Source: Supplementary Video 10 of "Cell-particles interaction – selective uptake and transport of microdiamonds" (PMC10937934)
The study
The authors add micron-sized diamond particles, latex beads or both to cultured mouse embryonic fibroblasts (MEF 3T3) and use live imaging and staining of fixed cells to study how cells interact with the particles, and whether myosin-II, myosin-X and the cytoskeleton play a part.

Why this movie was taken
It is an additional example from the live experiments in which both particle types are offered together, with no inhibitor mentioned. Cells appear in grey transmitted light. Red is fluorescence from nitrogen-vacancy centres in the microdiamonds; green is fluorescent latex (polystyrene) beads. Both are nominally 1 µm and carboxylated, and were generally pre-coated with serum to limit clumping. Particles settle onto the glass-bottom dish from the medium. Single panel; the printed clock runs from 0 to 180 min over 121 frames, about 1.5 min apart. Whether 0 min is the moment of particle addition is not stated. Scale bar 10 µm.

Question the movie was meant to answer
When both kinds of particle are within a cell's reach, how does the cell behave toward each, and where does each end up?

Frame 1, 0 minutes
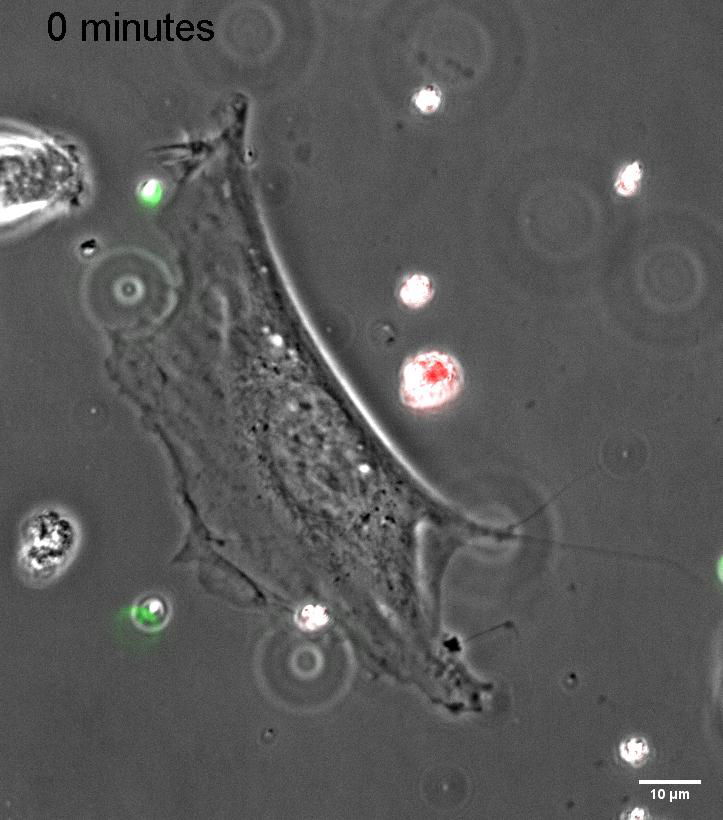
A single mouse fibroblast lies spread on the glass, with its oval, nucleolus-spotted nucleus surrounded by granular cytoplasm full of organelles and vesicles. Such cells normally crawl by pushing out actin-rich lamellipodia and filopodia, gripping through integrin adhesions and pulling with myosin-II. Those same protrusions can touch particles, and serum proteins coating both types here could offer ligands to cell receptors. A captured particle may be carried rearward by actin flow, engulfed or released, and the experiment asks whether diamond and latex meet different fates.

At this moment the cell looks polarised and under tension. One long side forms a smooth concave arc between anchored ends, as expected of a contractile edge, while the opposite side is thin, irregular and folded, probably ruffling. Fine fibres reach from the corners across the glass; whether they are filopodia or retraction fibres needs motion to tell.

One diamond particle or small clump already meets the thin margin, and a latex bead sits beside the spiky upper end. Another bead lies just outside the lower margin, its fluorescence displaced from its transmitted image, probably because it is loose and moved between exposures. Larger diamond clumps lie off the concave side, out of contact. The bright granules near the nucleus carry no particle fluorescence, so uptake is not evident yet.

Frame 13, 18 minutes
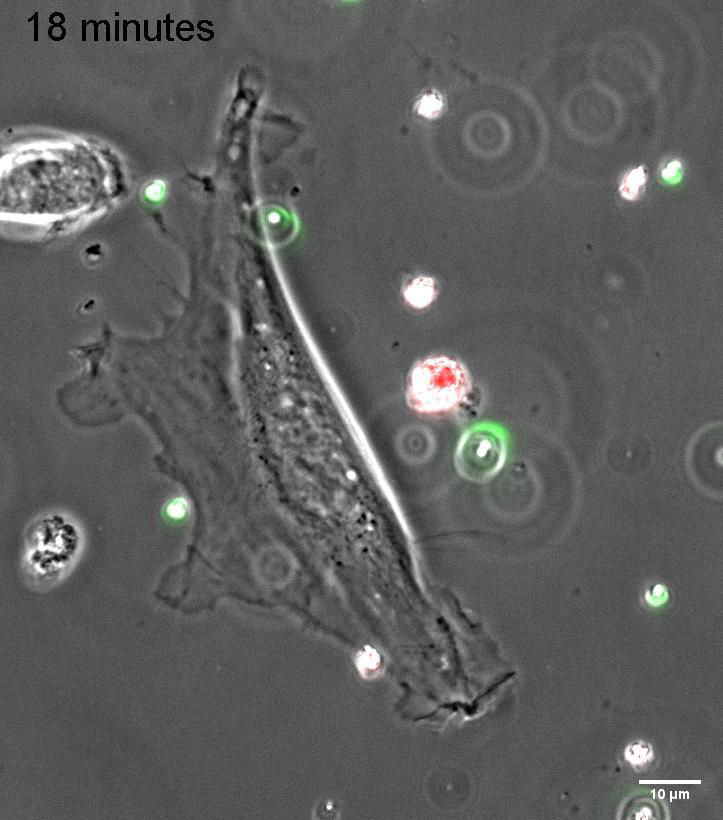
The fibroblast gives up an anchor on its concave side while extending its opposite margin. The pointed corner shortens slowly, then collapses between 15 and 18 minutes, leaving the contractile edge straighter and the body narrower. A sudden failure of adhesions under myosin-II tension probably explains this, and the thread left across the glass supports the retraction-fibre reading. Meanwhile the opposite side pushes out rounded lobes and the lower end spreads into a ruffling fan, probably through actin assembly.

The diamond at the thin margin travels about 11 µm toward that lower end, mostly after 3 minutes, while clumps out of reach stay put. It is therefore probably attached and towed by the moving edge, but it remains peripheral, with no sign of uptake.

Latex is held less clearly: the bead by the upper end stays in place despite a nearby thin process. Another, near a thin spike from the lower corner, is gone by 15 minutes; the bead at that margin at 18 minutes may be a different one.

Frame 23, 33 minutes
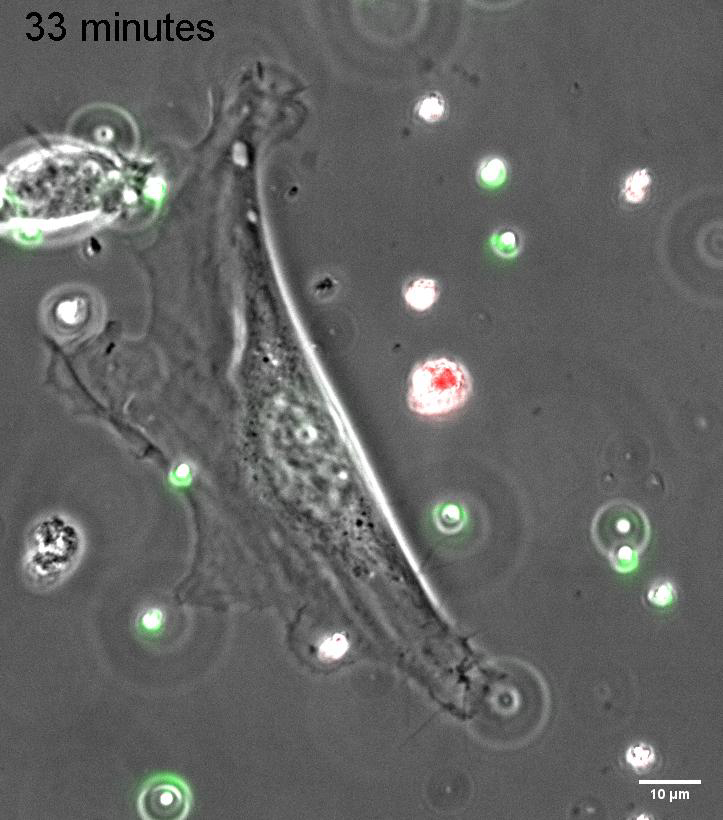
The fibroblast now probably holds both particle types, but draws the diamond further into its territory. The diamond shifts about 6 µm away from the lower end, fastest after 30 minutes, while the margin spreads into a thin rounded lobe around it. It thus passes from the cell's edge to inside its outline, probably by rearward actin flow plus new protrusion; whether it lies on, under or within the membrane cannot be told.

One latex bead has stayed at the thin margin since 18 minutes, travelling about 6 µm along it to the notch between two lobes. This strengthens the case that latex binds too, though it remains peripheral. A bead beside the contractile edge at 28–30 minutes is gone from there by 33, so that contact did not last. The faint latex signal over the nucleus probably comes from an out-of-focus bead above, not uptake.

The thin lamella fills in toward the neighbouring cell and the upper tip opens into a ruffling fan, while the lower fan narrows: protrusion is being redistributed.

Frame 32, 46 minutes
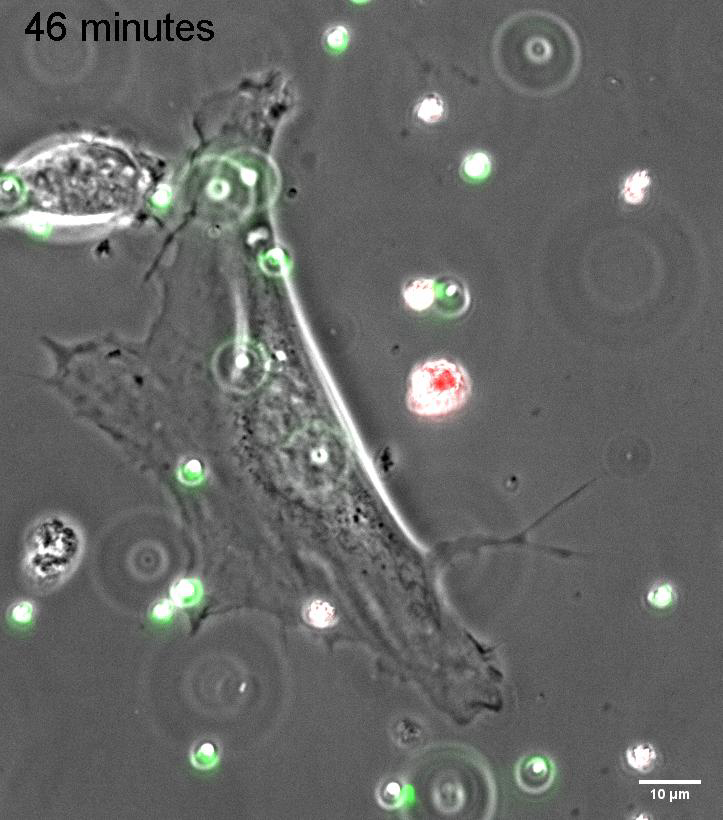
The fibroblast retracts the lobe that had spread around the diamond. By 36 minutes the diamond has moved about 5 µm further in, then stays almost still beside the margin. This corrects my last note: its place inside the outline was temporary, because the edge withdrew with it. Rearward actin flow or myosin-driven retraction could both do this, and uptake remains unproven.

Latex also meets the membrane. The notch bead drifts outward until 42 minutes, then snaps back about 6 µm by 45 with no lasting inward gain, as expected of a bead tethered to a fluctuating edge. Another bead, in place just outside the lower corner since 27 minutes, meets the margin by 36 but shifts only 1–3 µm while the edge folds and spreads around it, so it may be held by the glass rather than the cell. A newcomer slides along the margin to join it, perhaps only loosely held.

Between 37 and 46 minutes the contractile edge sends out a forked process about 30 µm long, roughly 3–4 µm/min at its fastest. Because it grows while the edge stays put, it is a protrusion, possibly reusing an old retraction fibre; it visibly captures no particle.

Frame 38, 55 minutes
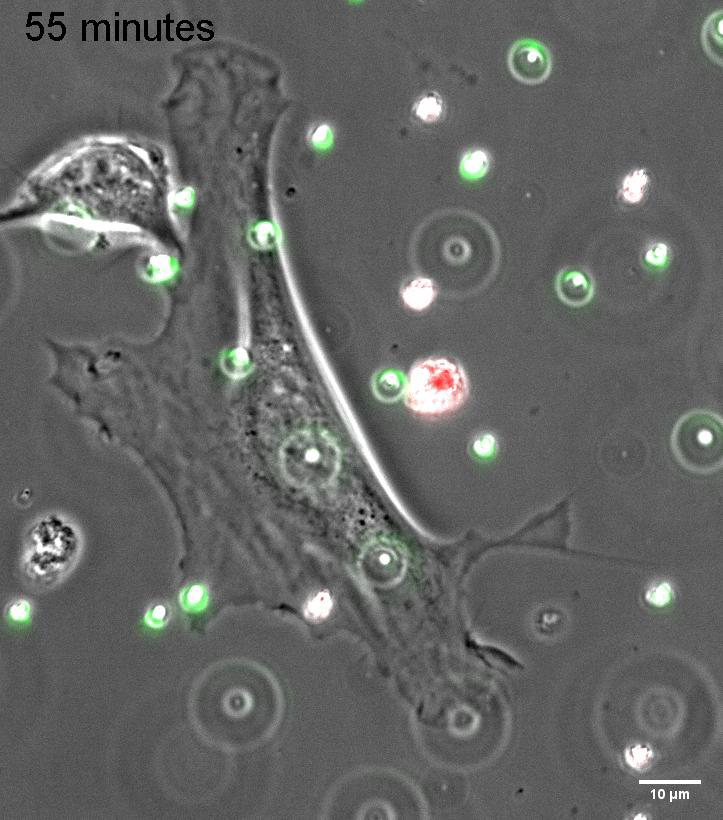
The fibroblast commits to its upper end, where the narrow ruffled tip opens after 49 minutes into a broad, rounded lamella about 5 µm further out, probably through branched actin assembly. On the contractile side, the forked process stays thin until about 51 minutes, then a web of lamella fills in between its arms, so it now guides new spreading.

Latex is held at several sites. A bead on the contractile edge moves steadily about 4–5 µm toward the upper tip, carried with the edge rather than rearward. Another beside the nucleus comes into focus and stays put, as if settled on the dorsal surface. The bead over the nucleus has also stayed in place, so I now think it rests on the cell there rather than floating above. The notch bead slides about 10 µm down the margin and probably joins the pair at the lower corner, where three beads are resolved at 54 minutes. Other contacts fail: two beads near the upper tip at 51–52 minutes are gone by 54.

The diamond barely moves and remains at the margin.

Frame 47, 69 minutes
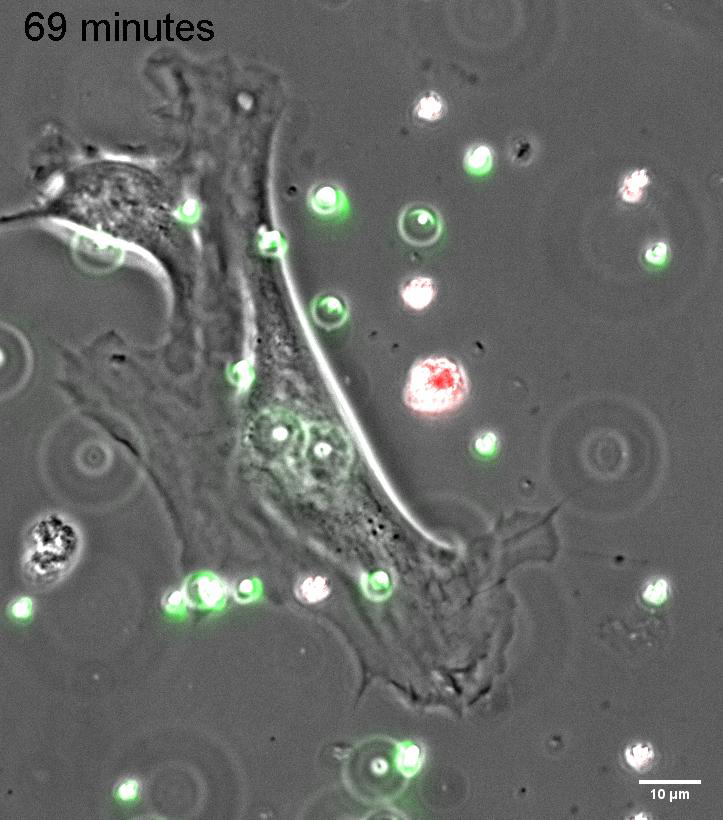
The fibroblast rebuilds its lower end. The web between the forked arms collapses to bare threads by 60–63 minutes, so my reading that it was guiding spreading was premature. After 63 minutes, though, the lower end widens into a ruffling fan, and by 69 a new lamella follows the old arms. Adhesive traces left behind may favour that path, but renewed actin assembly alone could do it.

Latex accumulates along the lower margin. A bead outside the lower corner closes up by about 3–4 µm against those already there, and another joins the margin by 64, leaving a row beside the diamond. Whether the cell or the glass beneath holds this row is not clear. A second bead settles over the nucleus by 69; both lie out of focus above the flat lamella, as expected on the tall dorsal surface. A bead below the nucleus comes into focus by 57 and stays, drifting about 4 µm toward the lower end. Several other contacts vanish within one or two frames.

The diamond gains only 2–3 µm inward and remains marginal; uptake of either particle is still unproven.

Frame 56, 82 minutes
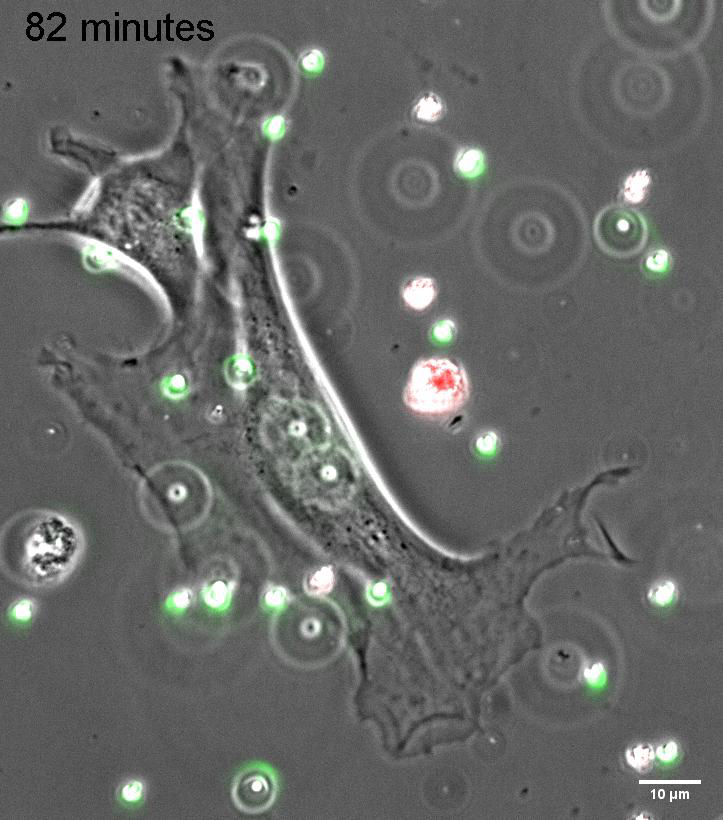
The fibroblast now draws a latex bead inward, the clearest such case so far. The bead meets the thin lamella beside the neighbouring cell by 78 minutes, then travels about 5–6 µm inward by 82 while the nearby margin hardly moves. That speed, roughly 1.3 µm/min, suits coupling to rearward actin flow, so latex is not confined to following the edge as earlier beads did. The bead may still be riding the upper surface.

Capture remains selective: another bead stays on the upper contractile edge after sliding about 5 µm along it, while one touching the lower fan at 81 is gone by 82. The diamond gains only about 2 µm and stays marginal.

The lower fan advances about 7 µm and its side arm 12–14 µm, forking by 81, so protrusion now favours this end. A phase-bright granule without particle fluorescence moves about 20 µm back from the upper tip, mostly after 78; it may be a macropinosome or other vesicle, but it is not evidence of particle uptake.

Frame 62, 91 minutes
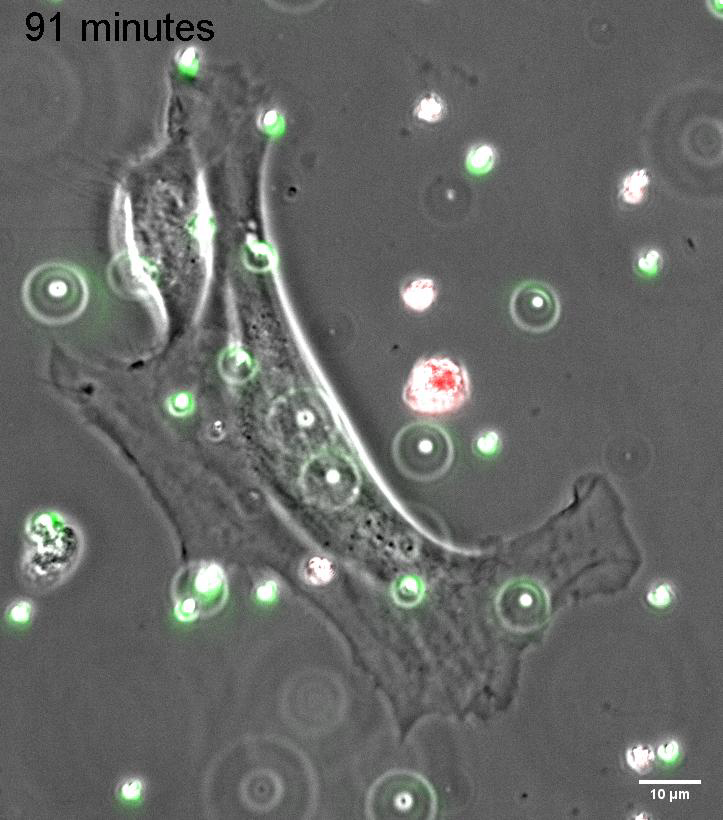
The fibroblast recycles its lower lamella rather than simply extending it. A dark fold forms at the fan's margin by 84 minutes, lies several micrometres inward by 85–87 and is gone by 88. This is probably a ruffle swept back by actin flow and contraction. The side arm thins meanwhile, then opens into a broad lamella from 88 to 91 as the main fan narrows.

Latex moves inward again. The bead on the upper contractile edge reverses its earlier course, shifting about 5 µm toward the nucleus, mostly between 85 and 88, and goes out of focus, probably climbing onto the thicker dorsal surface. The bead below the nucleus moves about 5 µm deeper in steps, while the one captured at 78 slows to about 3 µm.

The neighbouring cell loses its long tail between 85 and 88. Its edge recoils carrying a bead along, so that bead is probably attached too.

The diamond shifts only 1–2 µm and stays near the margin. Internalisation remains unproven for both types.

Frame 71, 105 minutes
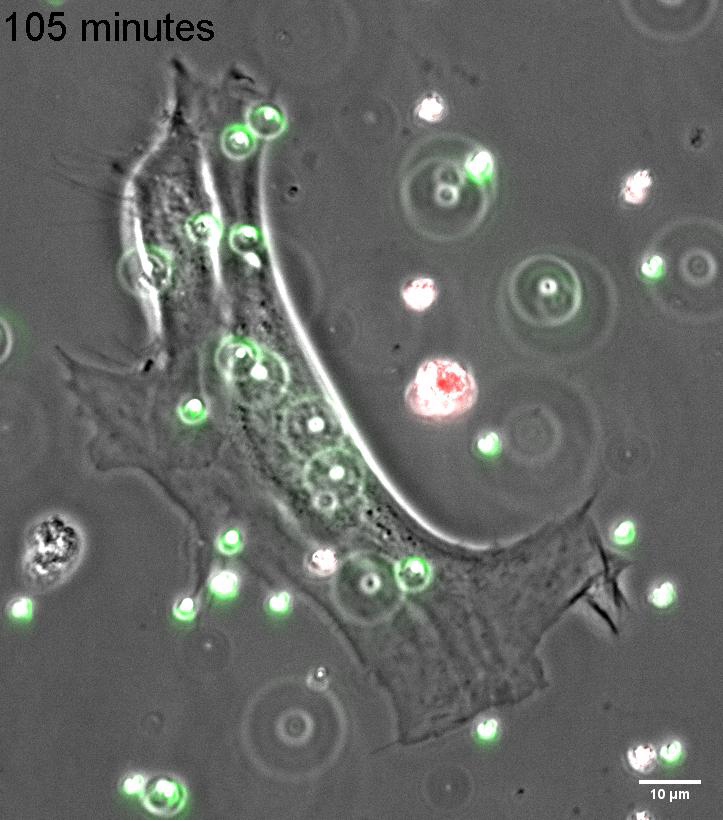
The fibroblast joins its lower fan and side arm into one broad lamella, mostly between 96 and 102 minutes, then loses tension on the arm's outer margin, which by 105 is crumpled into dark, spiky folds. Local adhesion failure or strong ruffling could explain this. On the opposite side, a lobe has pushed out about 6 µm below the neighbouring cell by 100.

Contact alone does not ensure capture. Between the lobe and the diamond, the thin margin draws back a few micrometres from the row of latex beads it had touched since about an hour, and they stay behind, joined to it only by short threads. A bead beside the arm from 93–94 minutes, touched by its edge by 99, lies just outside it at 105, and one beside the lower fan stays put from 93, even as the margin meets it. These beads probably stick more firmly to the glass than to the cell.

Retained latex moves slowly: the bead below the nucleus shifts about 3 µm nearer it, while the one that had climbed from the contractile edge drifts back about 3 µm toward the upper tip, so inward transport is reversible. A new out-of-focus bead lies over the cell body at 105.

The diamond gains about 2 µm, and uptake remains unproven.

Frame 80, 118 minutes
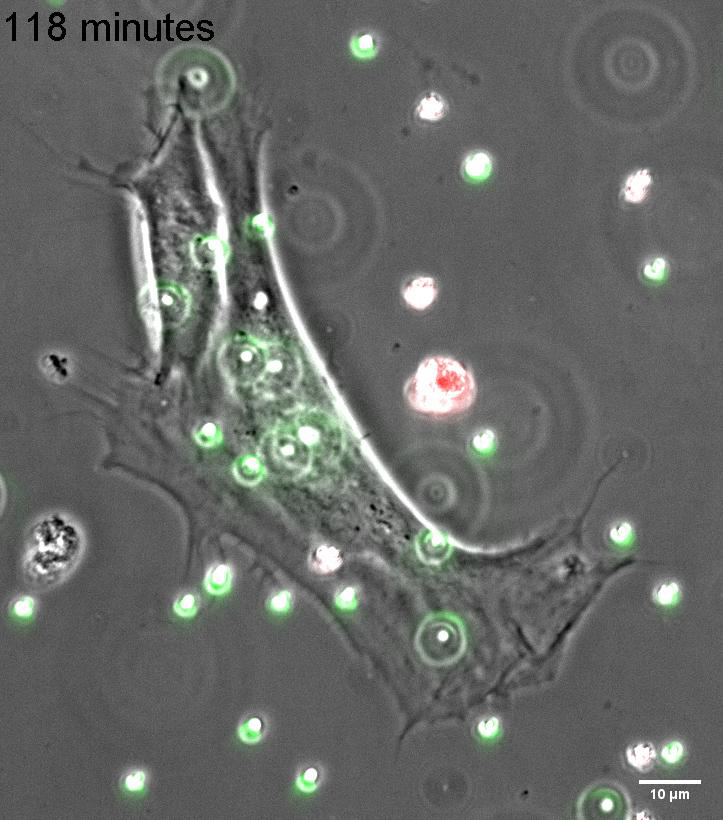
The fibroblast keeps its lower fan in place while remodelling its edge. Dark folds shift around the margin, with little net advance, as expected of ruffles forming and collapsing. By 118 a slender process rises from the arm, while the corner below the neighbouring cell withdraws to threads, probably retraction fibres. The margin there now lies up to about 7 µm from the latex row, whose beads stay on the glass at the ends of such threads.

Latex gathers over the nuclear region. One bead appears there by 114, and it and two earlier residents draw into a tight group by 117, mostly within three minutes. Dorsal actin flow may herd them, though their blurred images fit surface beads as well as internal ones. The bead captured at 78 moves about 4 µm further inward, but the one below the nucleus shifts about 6 µm to the contractile edge, so the nucleus is not every bead's destination.

A bead touching down beside the diamond at 108 slides roughly 6 µm along the margin and stays, whereas two near the upper tip are gone by 114. The bead outside the lower fan remains as the edge withdraws, strengthening the case that it sticks to glass. The diamond barely moves; uptake remains unproven.

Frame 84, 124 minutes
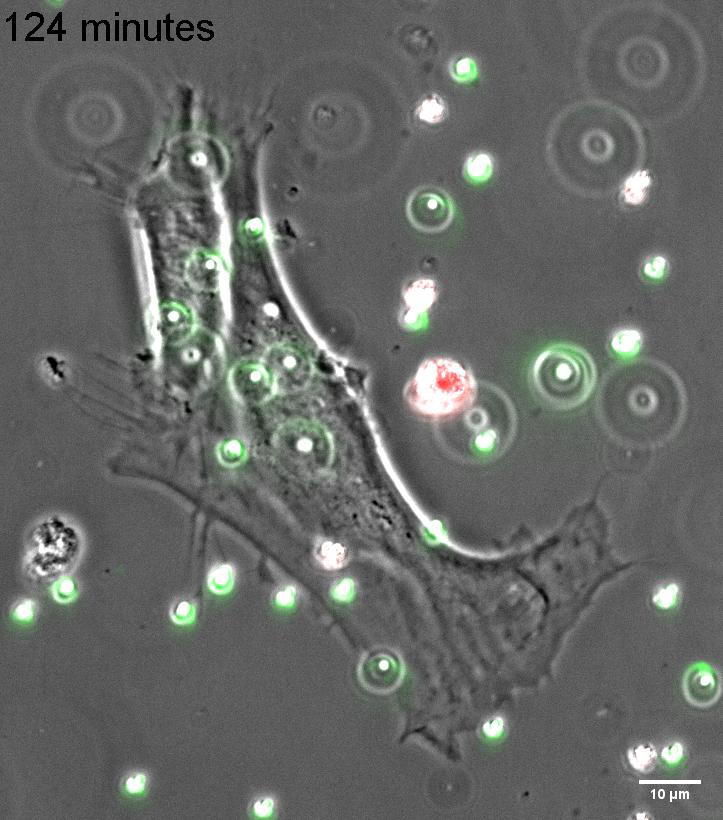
The fibroblast fails to keep the latex cluster that gathered over its nucleus. Three beads are still resolved there at 120–121 minutes, but by 123 one lies near the contractile edge, and by 124 a single bead remains. So quickly breaking up, the group probably rested on the dorsal surface, which corrects my last note: its assembly need not have been actin herding. Yet two of its beads had stayed over the nucleus for about 60 and 90 minutes, so even a long stay does not secure a bead. The pair higher over the cell body stays.

One bead between the two cells keeps moving about 5 µm toward the lower cell body at a steady 0.8 µm/min, consistent with coupling to cortical flow. Bead visits beside the diamond and over the lower lamella last one or two frames, while the diamond shifts only about 1 µm.

The contractile edge sprouts spikes at 120 that become a folded ruffle by 123, leaving the edge kinked at 124; local actin assembly, perhaps with eased tension, could do this. The arm's slender process gives way to a broader, jagged lamella. Uptake remains unproven.

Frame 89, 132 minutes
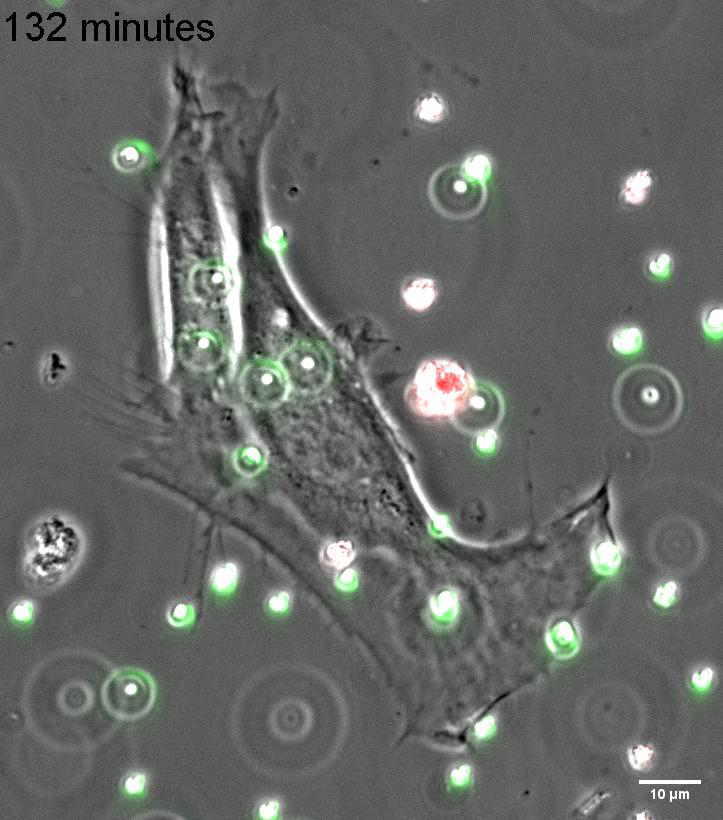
The fibroblast's contractile edge now reaches the large diamond clump. After 124 minutes it pushes out thin lobes, and by 127 a spiky fold and a rounded lobe come up to the clump's side. They are gone by 129; at 130 a thin process like a filopodium touches it again. The clump stays within 1 µm, so these first apparent contacts probe it without moving it. Nearer the arm, another thin process about 15 µm long touches no particle.

The side arm keeps a newly arrived latex bead while its membrane advances and collapses around it. A bead sits on the arm by 126 minutes and probably persists, although a second passes close at 127. By 130 a thin lobe reaches past it; by 132 this has crumpled into dark folds, returning the bead to the margin. As with the diamond's earlier lobe, enclosure within the outline is not uptake; local adhesion loss or a ruffle folding back could explain the collapse.

Other beads land on the lower lamella by 130 and on its margin by 132, too recently to call captured. The last bead over the nucleus is gone by 129. The neighbouring cell narrows, and one of its beads moves about 6–7 µm along it. The small diamond shifts only about 1 µm; uptake remains unproven.

